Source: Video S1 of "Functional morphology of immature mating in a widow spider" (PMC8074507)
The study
The authors work on the brown widow spider, Latrodectus geometricus, whose males may mate with adult females or with late-subadult females, a few days before the female's final moult. They compare the genitalia of subadult and adult females, virgin and mated, using light microscopy, histology and micro-CT.

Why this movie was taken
It documents the behaviour of a male with a late-subadult female. It is a close-up of live, unstained spiders in natural colour, in a single view; there are no markers or genetic treatments. The female genital area lies on the underside of the opisthosoma (abdomen) and is dark brown at this stage. Males have chelicerae (mouthparts) and paired pedipalps, which carry the copulatory organs; the part inserted in mating is called the embolus. The frames have no labels, clock or scale bar. The magnification, real frame interval and any cuts or speed changes are not stated.

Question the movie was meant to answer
How does the male interact with the genital area of a female that has not yet moulted to adulthood, which of his body parts does he use, and does the appearance of that area change?

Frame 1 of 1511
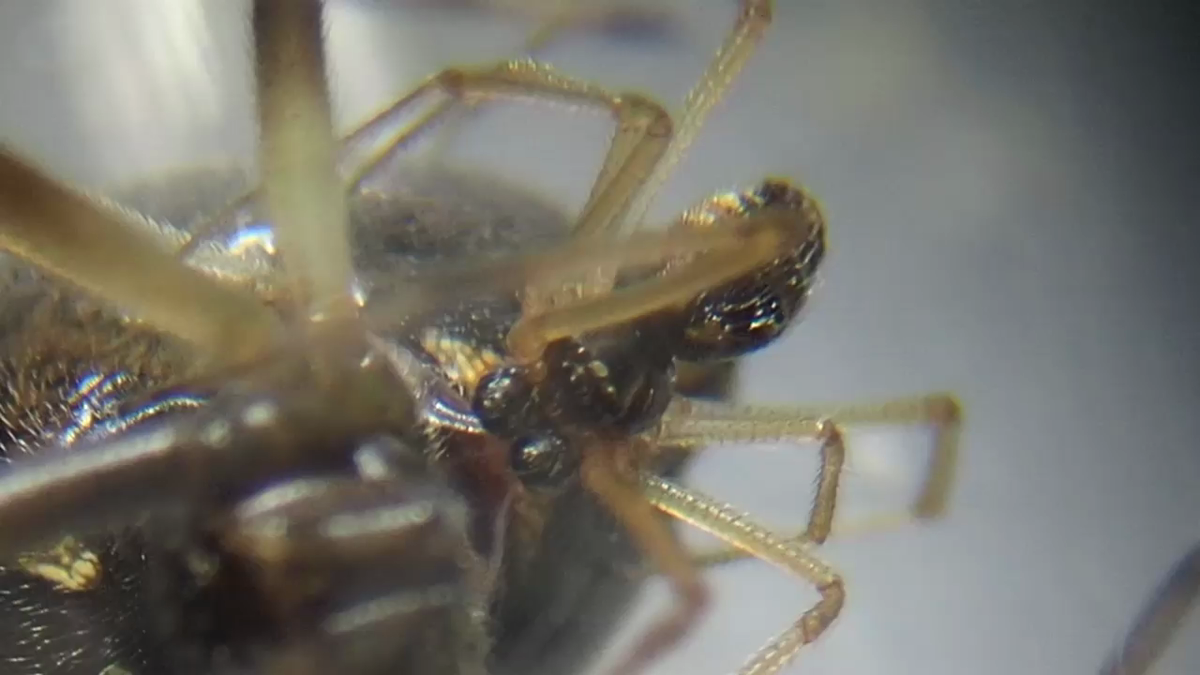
A male brown widow has climbed onto a much larger late-subadult female and is positioned for close contact with her genital area, though the frame does not show mating under way. His small, dark prosoma lies against her underside, with his slender legs spread around it. The paired rounded, glossy bodies at his front are probably the bulbs of his pedipalps, held next to her cuticle; his opisthosoma projects away from her. The thick limbs crossing the view are hers, and they partly hide the site, so I cannot yet tell whether his chelicerae or palps touch it.

In spiders generally, a male loads sperm into his palps beforehand. During mating, haemolymph pressure inflates the soft membranes of the bulb, driving the embolus into the female's copulatory duct, which leads to her sperm-storing spermathecae. In an adult widow that opening is exposed. In a late subadult, adult genitalia have largely formed beneath the old cuticle, which still covers them until the moult.

The movie therefore asks how he gets past this barrier: whether he opens it with his chelicerae, works at it with his palps, or both, and whether the dark-brown cuticle changes. No breach, fluid or inserted embolus is discernible now, giving only a partly obscured starting point.

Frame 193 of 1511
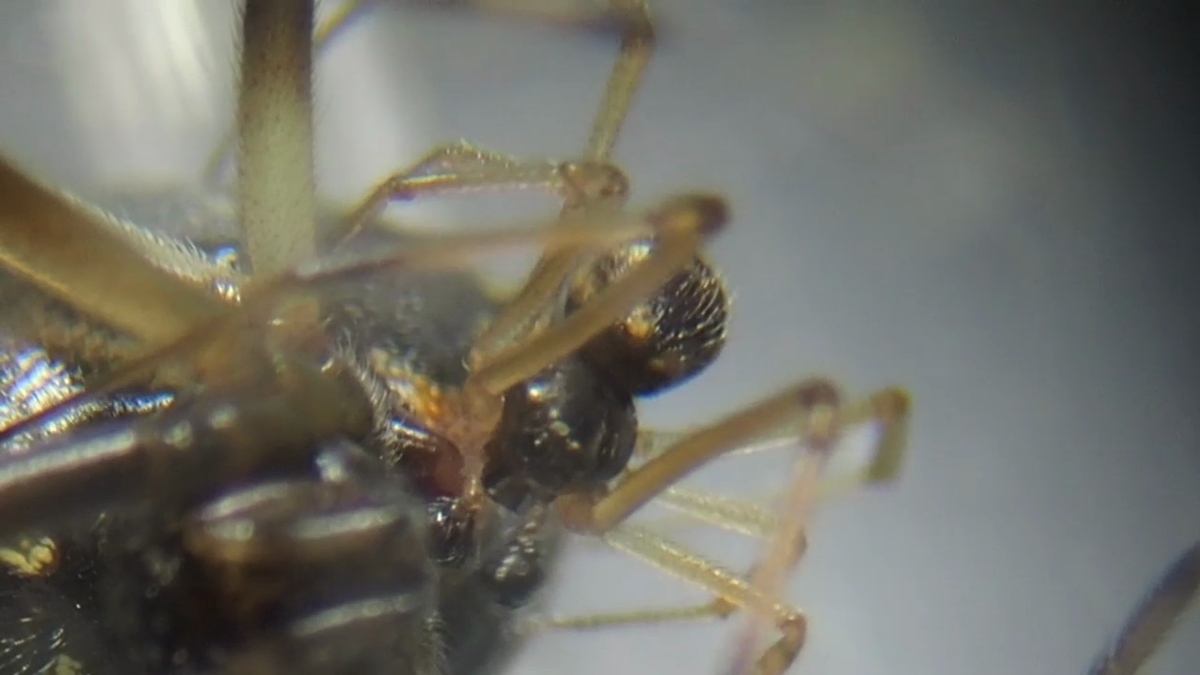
The male is now working at the site with his mouthparts as well as his pedipalps. He first swings back, leaving the female's genital mound bare for a moment: it is a smooth, reddish-brown bulge with an even outline, and no tear or fluid is discernible on the part facing us. He then comes forward with one palp on either side of the mound, and between them his chelicerae show as a blunt, dark-brown block projecting below his eyes, held very close to the cuticle or against it. Afterwards both palps swing to one side of the mound. His legs keep re-bracing on her while her thick limbs stay nearly still, so she is tolerating him.

A palp coupled by its embolus should stay anchored, so this repositioning suggests that he has not inserted. Spreading the palps clears the way for the chelicerae. In this species, other work reports that males bite open the body wall over the developed genitalia (PMC11963396), and this posture would suit that. His fangs cannot be resolved, though, so contact to feel, grip or bite would look alike here. The palps may be sensing the covered genitalia or bracing beside it.

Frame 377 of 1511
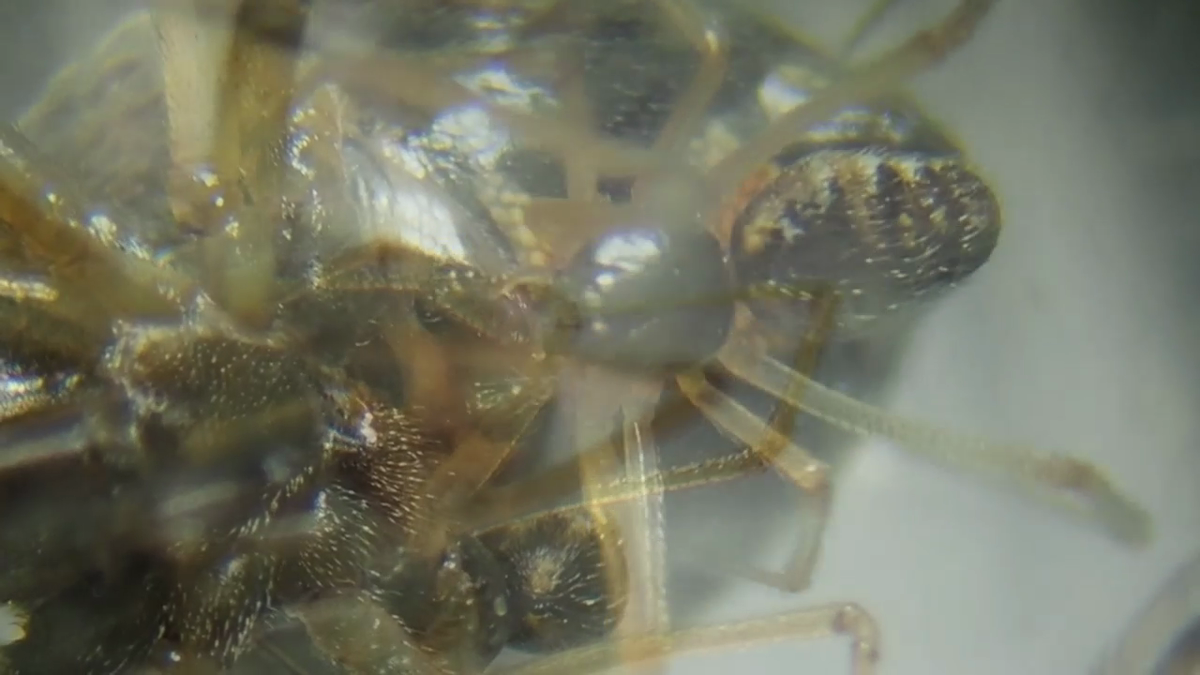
The male keeps repositioning at the female's genital area and has not settled into a coupling. With his legs braced on her, his prosoma and opisthosoma pivot back and forth across the site, and his palps travel with him, sometimes to either side of the reddish-brown mound, sometimes to one side of it. Much of the palps' movement therefore comes from his whole body swinging, although the gap between them also changes.

Partway through, his palps spread and his chelicerae again come up to the mound as a blunt block between them, so close that only a thin strip of her cuticle shows in front. This repeats the earlier posture and makes mouthpart work on the cuticle more likely, but I cannot see the fangs open or close. A lodged embolus would tether him, so the mobility still argues against insertion. Mechanosensory hairs on his palps and legs probably help him locate the covered genitalia.

Whenever he swings clear, the visible side of the mound is still smooth, with no discernible tear or fluid. The current frame blends two shots, so the second male outline and apparent jump are not behaviour; an unknown time may have passed.

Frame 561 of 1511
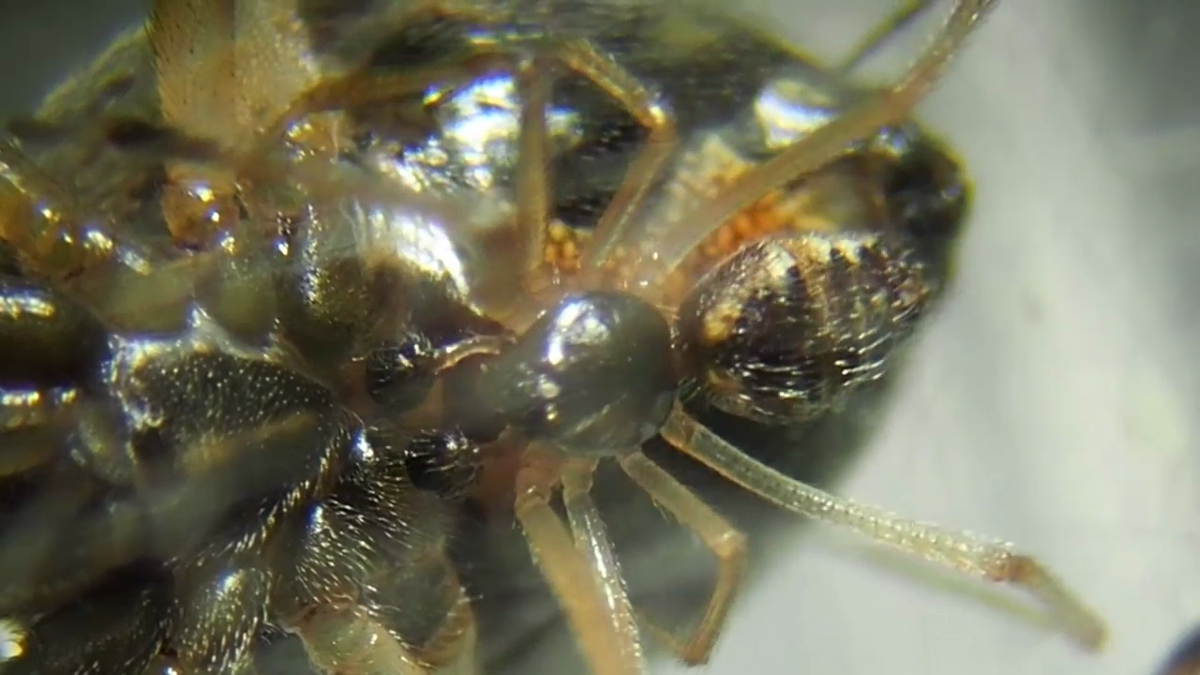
The female's genital cuticle now looks torn. As the new shot clears, a pale, sharply notched edge with a pointed flap lies along the forward rim of her genital mound, and darker, glossy reddish tissue shows just behind it. Each time the male's palps uncover it, the notch has the same shape and moves only as her limb bases do, with slight camera drift, so it is a fixed part of her surface and not a passing highlight. In the previous shot the visible side of the mound was smooth. The opening was therefore probably made then or in the unknown gap between shots, although the changed viewing angle makes the comparison inexact.

The male is still working over the site. He faces her prosoma, lying over the orange hourglass. His palps come together, shift to one side, separate and come together again as his body swings across her midline; then he advances and spreads them to either side of the mound, with the front of his prosoma close against it. He may be widening the opening with his chelicerae, which his head hides, or feeling for the genital opening with his palps. Neither palp stays anchored, so sustained coupling looks unlikely. Her body stays largely still.

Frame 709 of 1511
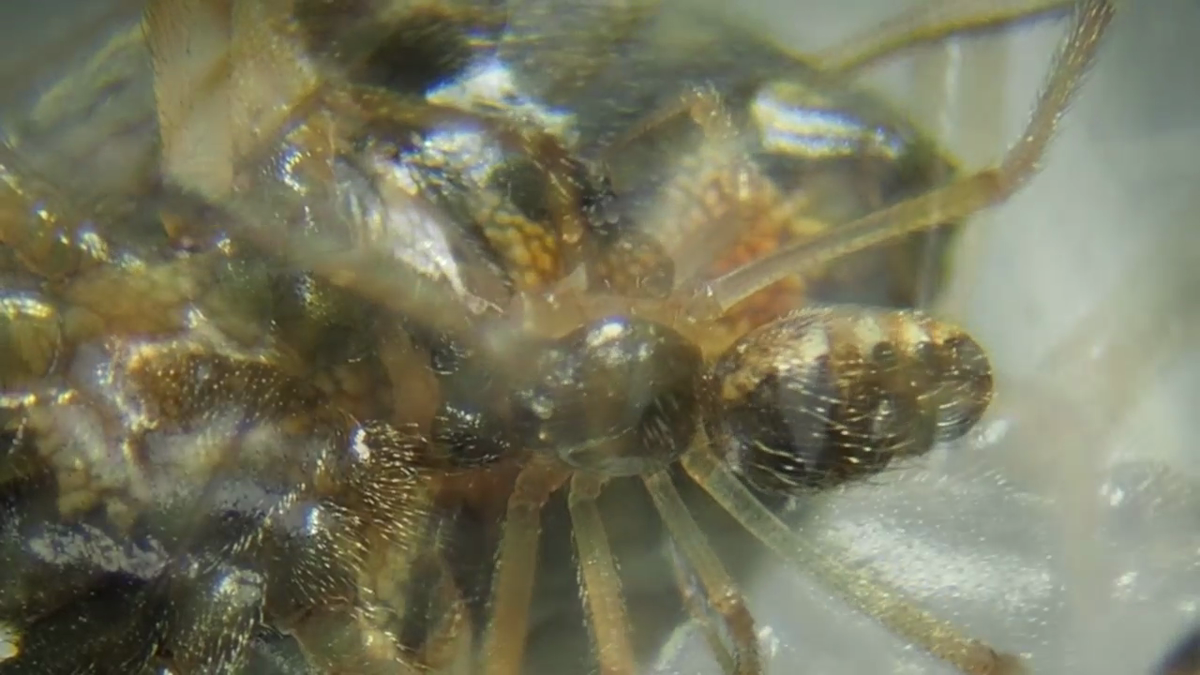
The male backs off from the female's genital area, then returns and presses in more steadily, so he is still alternating contact with repositioning. As he withdraws, his palps come together on one side and the mound is uncovered. He then advances with the palps spread to either side of it, pivots his opisthosoma across her midline, re-braces his legs and keeps the front of his prosoma close to her cuticle with only small shifts.

This short hold is the steadiest contact in this interval. It could be sustained mouthpart work at the opening, with the legs supplying leverage and the palps feeling or bracing alongside, or a palp seeking purchase. His own head hides the contact point, so I can confirm neither a bite nor an inserted embolus.

The pale, notched edge on the mound's forward rim reappears whenever his palps move aside and keeps its shape, so the tear is not visibly growing now; most of the opening was probably made before this. I see no fluid welling from it.

The current frame dissolves into another shot, so the pale textures over the female are not a genital change.

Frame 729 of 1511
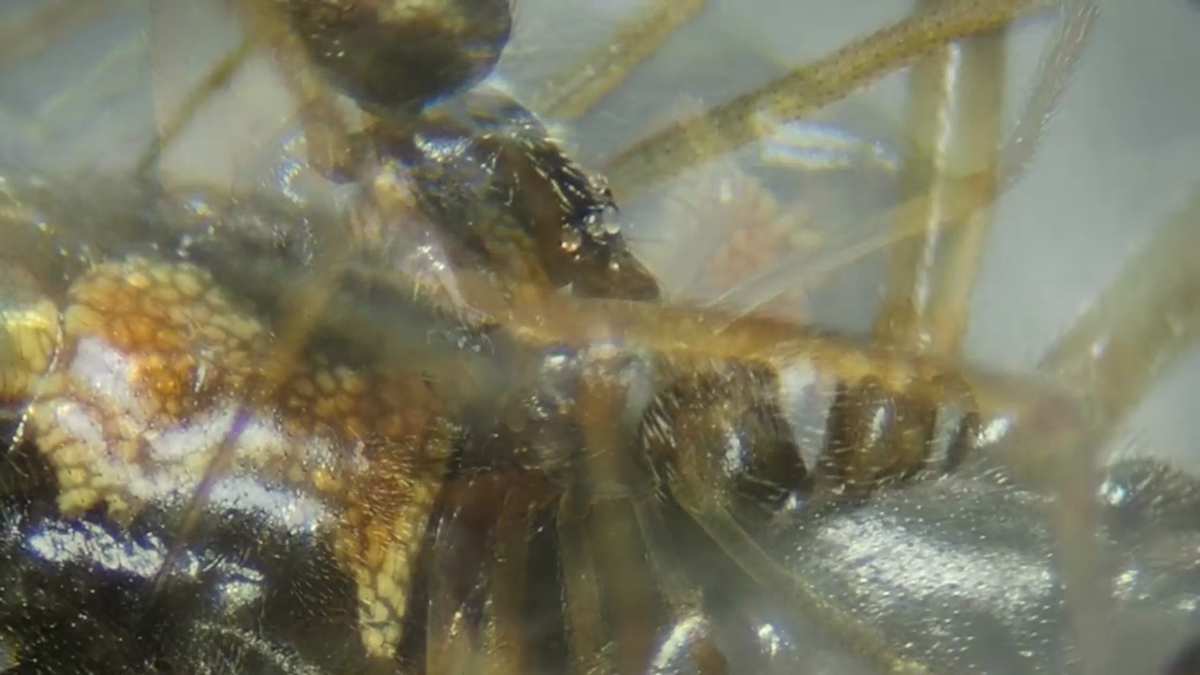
The male is still on the female's underside, but no behavioural step can be read here because one shot is dissolving into another, with unknown time between them. In the emerging shot he is seen from the side: his dark opisthosoma is held up and away from her, his prosoma slopes down toward the front of her opisthosoma, and one of his own legs stretches forward across the view. He has therefore either stayed at the site or returned to it. That leg and the fading picture of the old shot hide his chelicerae and palps, so I cannot test whether the earlier steady hold was mouthpart work or a palp seeking purchase. The banded body still faintly visible is his opisthosoma from the outgoing shot.

The orange, tile-like area that becomes clear on her underside is the hourglass, probably pigment cells seen through the cuticle; the white patches over it are surface glare. It emerges through the dissolve, not through a colour change or cuticle opening. Her torn genital rim is not identifiable in this view, and no fluid or inserted embolus is discernible.

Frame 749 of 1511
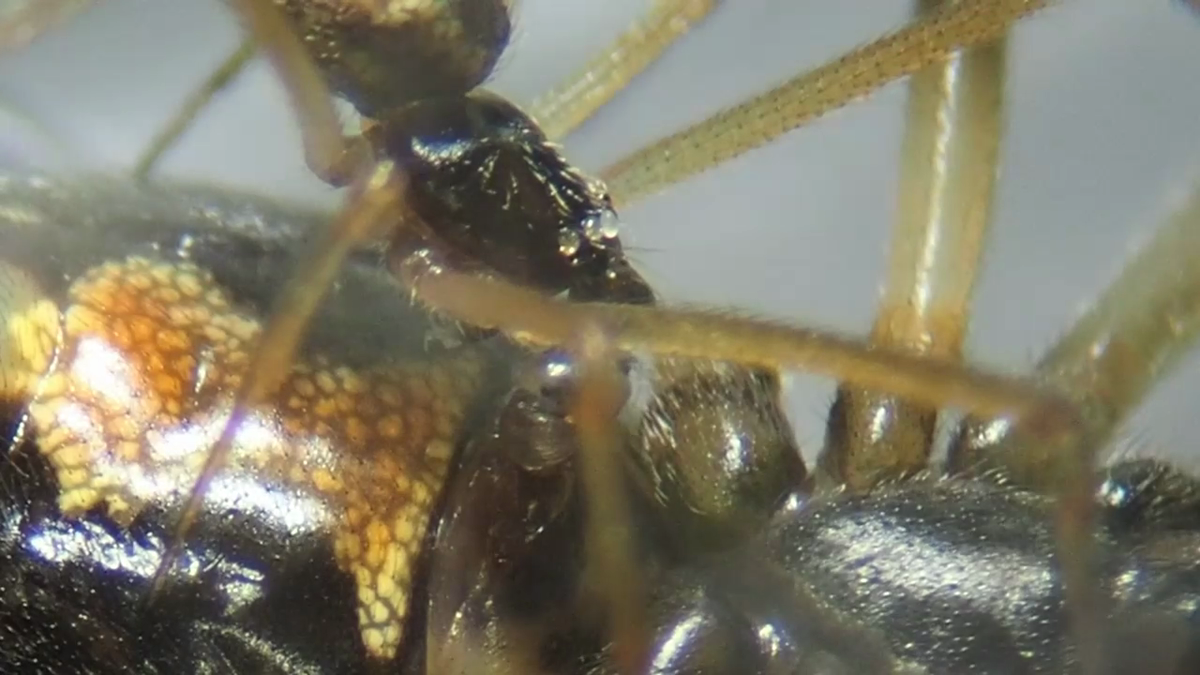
The male is holding a nearly fixed pose on the female as the dissolve clears. His prosoma stays low at the front of her opisthosoma, his opisthosoma is raised away from her, and his legs stay braced. This contrasts with his earlier swinging and suits either sustained mouthpart work or a palp trying to couple, but the hold is too brief to choose between them.

Just beneath his prosoma, on her dark-brown genital region, a small glossy structure with curved ridges becomes visible, capped by a paler, translucent dome. It is probably the bulb of one palp, and its position directly on the mound makes coupling the likelier reading. I cannot see an embolus entering her, and the fading picture of the old shot prevents me from telling whether the translucent cap is a filled membrane. His chelicerae remain hidden. The bulb and his leg cover the part of the mound where the torn rim was seen, so its state cannot be followed here.

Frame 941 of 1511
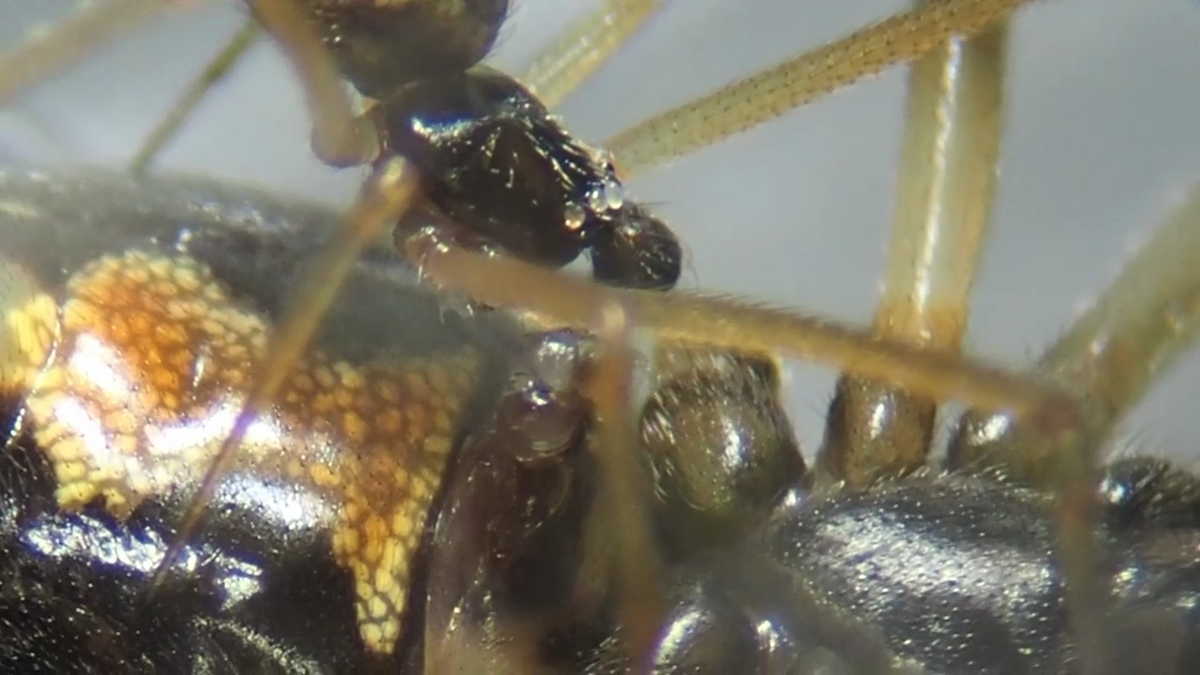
The male now seems to be mating: one palp probably stays coupled at the female's genital region while the other swings free. The free palp, a dark, bristly knob in front of his eyes, snaps forward three times, about 72 frames apart, stays out for roughly 30 frames and then folds back beside his face. His prosoma rocks slightly with it, while his legs stay braced and she remains still. The hold I described last time was therefore probably one phase of this cycle.

The glossy bulb at her genital region stays in place, and its translucent dome swells and sinks in the same rhythm, but lagging. The dome is lowest just as the free palp snaps out, keeps rising while that palp is extended, and sinks while it is folded. This suggests a haematodocha, the bulb's soft membrane, filling and emptying with haemolymph. One pressure rise could throw out the free palp at once and fill the stiffer, coupled bulb more slowly; palp muscles could act instead.

In this species, shallow inflations accompany threading of the embolus and full ones follow complete insertion (PMC11963396); I cannot tell which these are. The embolus stays hidden, so insertion remains an inference.

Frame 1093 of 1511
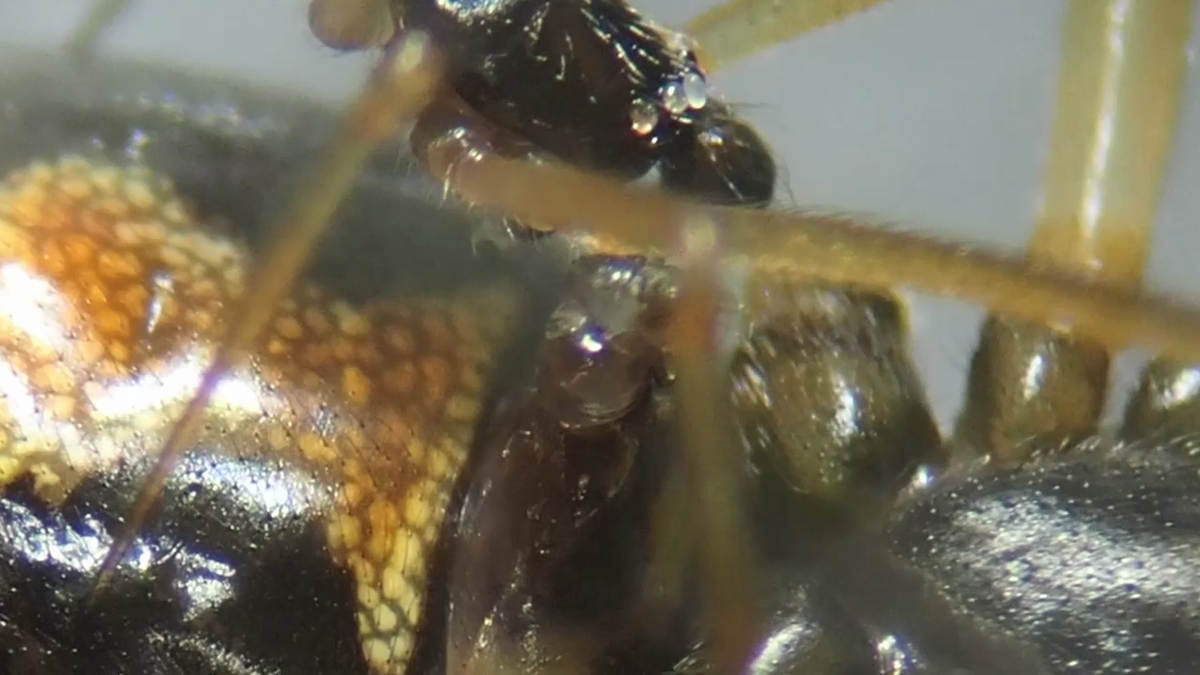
The male keeps up the same pumping cycle, so the coupling inferred in my last note is being sustained. The free palp sinks until it is nearly hidden beside his face, snaps well forward of his eyes, and folds again; it does so twice here, the second time returning only partway by the current frame. His prosoma rocks with it and his legs stay braced.

At the female's genital region, the translucent dome of the other palp's bulb repeats its lagging rise and fall: it is lowest as the free palp snaps out, climbs while that palp is extended, and sinks slowly while it is folded. The dome's outline itself moves, which strengthens the haematodocha reading and makes changing glare a weak explanation. The palp's position thus matches filling or emptying better than it matches fullness, as expected if one prosomal pressure pulse extends a free limb quickly and fills a resisting bulb slowly. Each cycle takes about 75 to 80 frames, slightly longer than before.

The bulb stays in place through each cycle, as expected if its embolus is lodged, and the female remains still. The embolus and sperm transfer are not visible. The larger final view is a magnification change, not extra swelling.

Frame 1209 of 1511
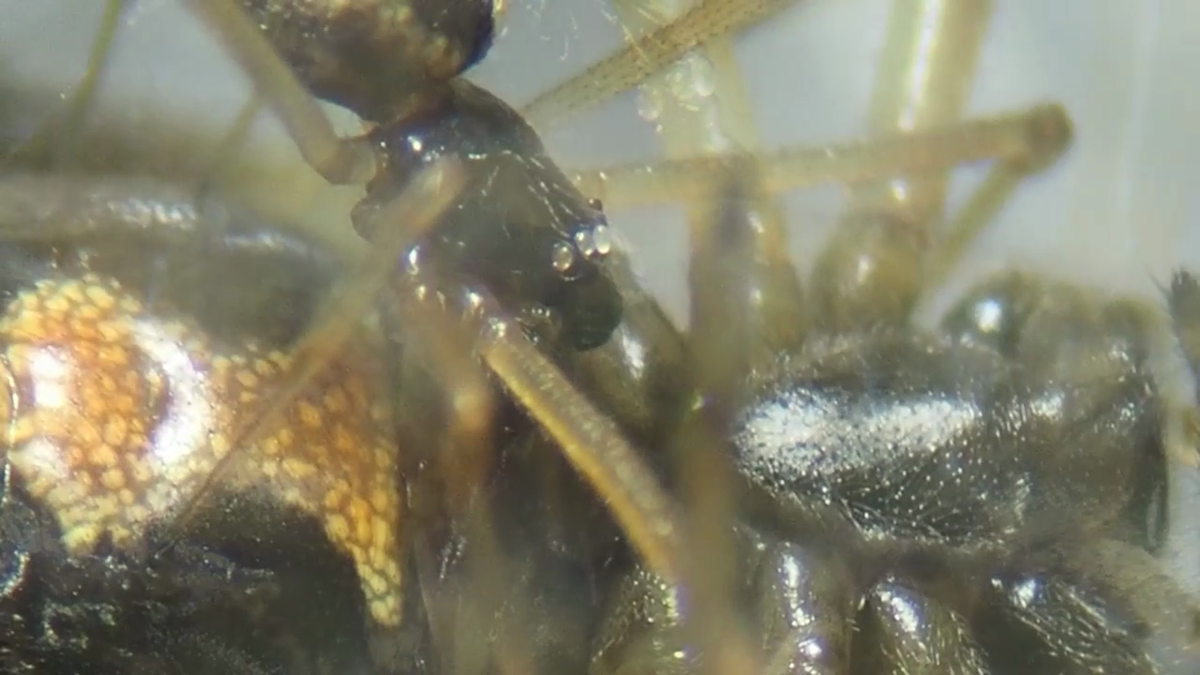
The male completes another pumping cycle, so the inferred coupling continues until the shot changes. His free palp withdraws beside his face, stays tucked there, then snaps well forward and is already folding again as the picture fades. Meanwhile the other bulb keeps its place at the female's dark-brown genital region, as expected if its embolus is lodged, and she stays still.

The translucent dome follows the established order. It is still rounded when the free palp has just tucked in, empties slowly, reaches its lowest point as the palp snaps out again, and then refills. This last low point comes almost 90 frames after the one before, against about 72 earlier, so the pumping is slowing if the playback speed is constant. A slower rhythm could reflect his tiring or a later stage of insertion; the movie cannot say which.

After a dissolve and an unknown gap, the male's prosoma is lower over her genital region, with a dark knob, probably a palp, tucked below his eyes. He may still be coupled or repositioning; his head and a leg hide the bulb and any chelicera contact. The wider view shows her sternum ahead of him, confirming that he faces her prosoma.

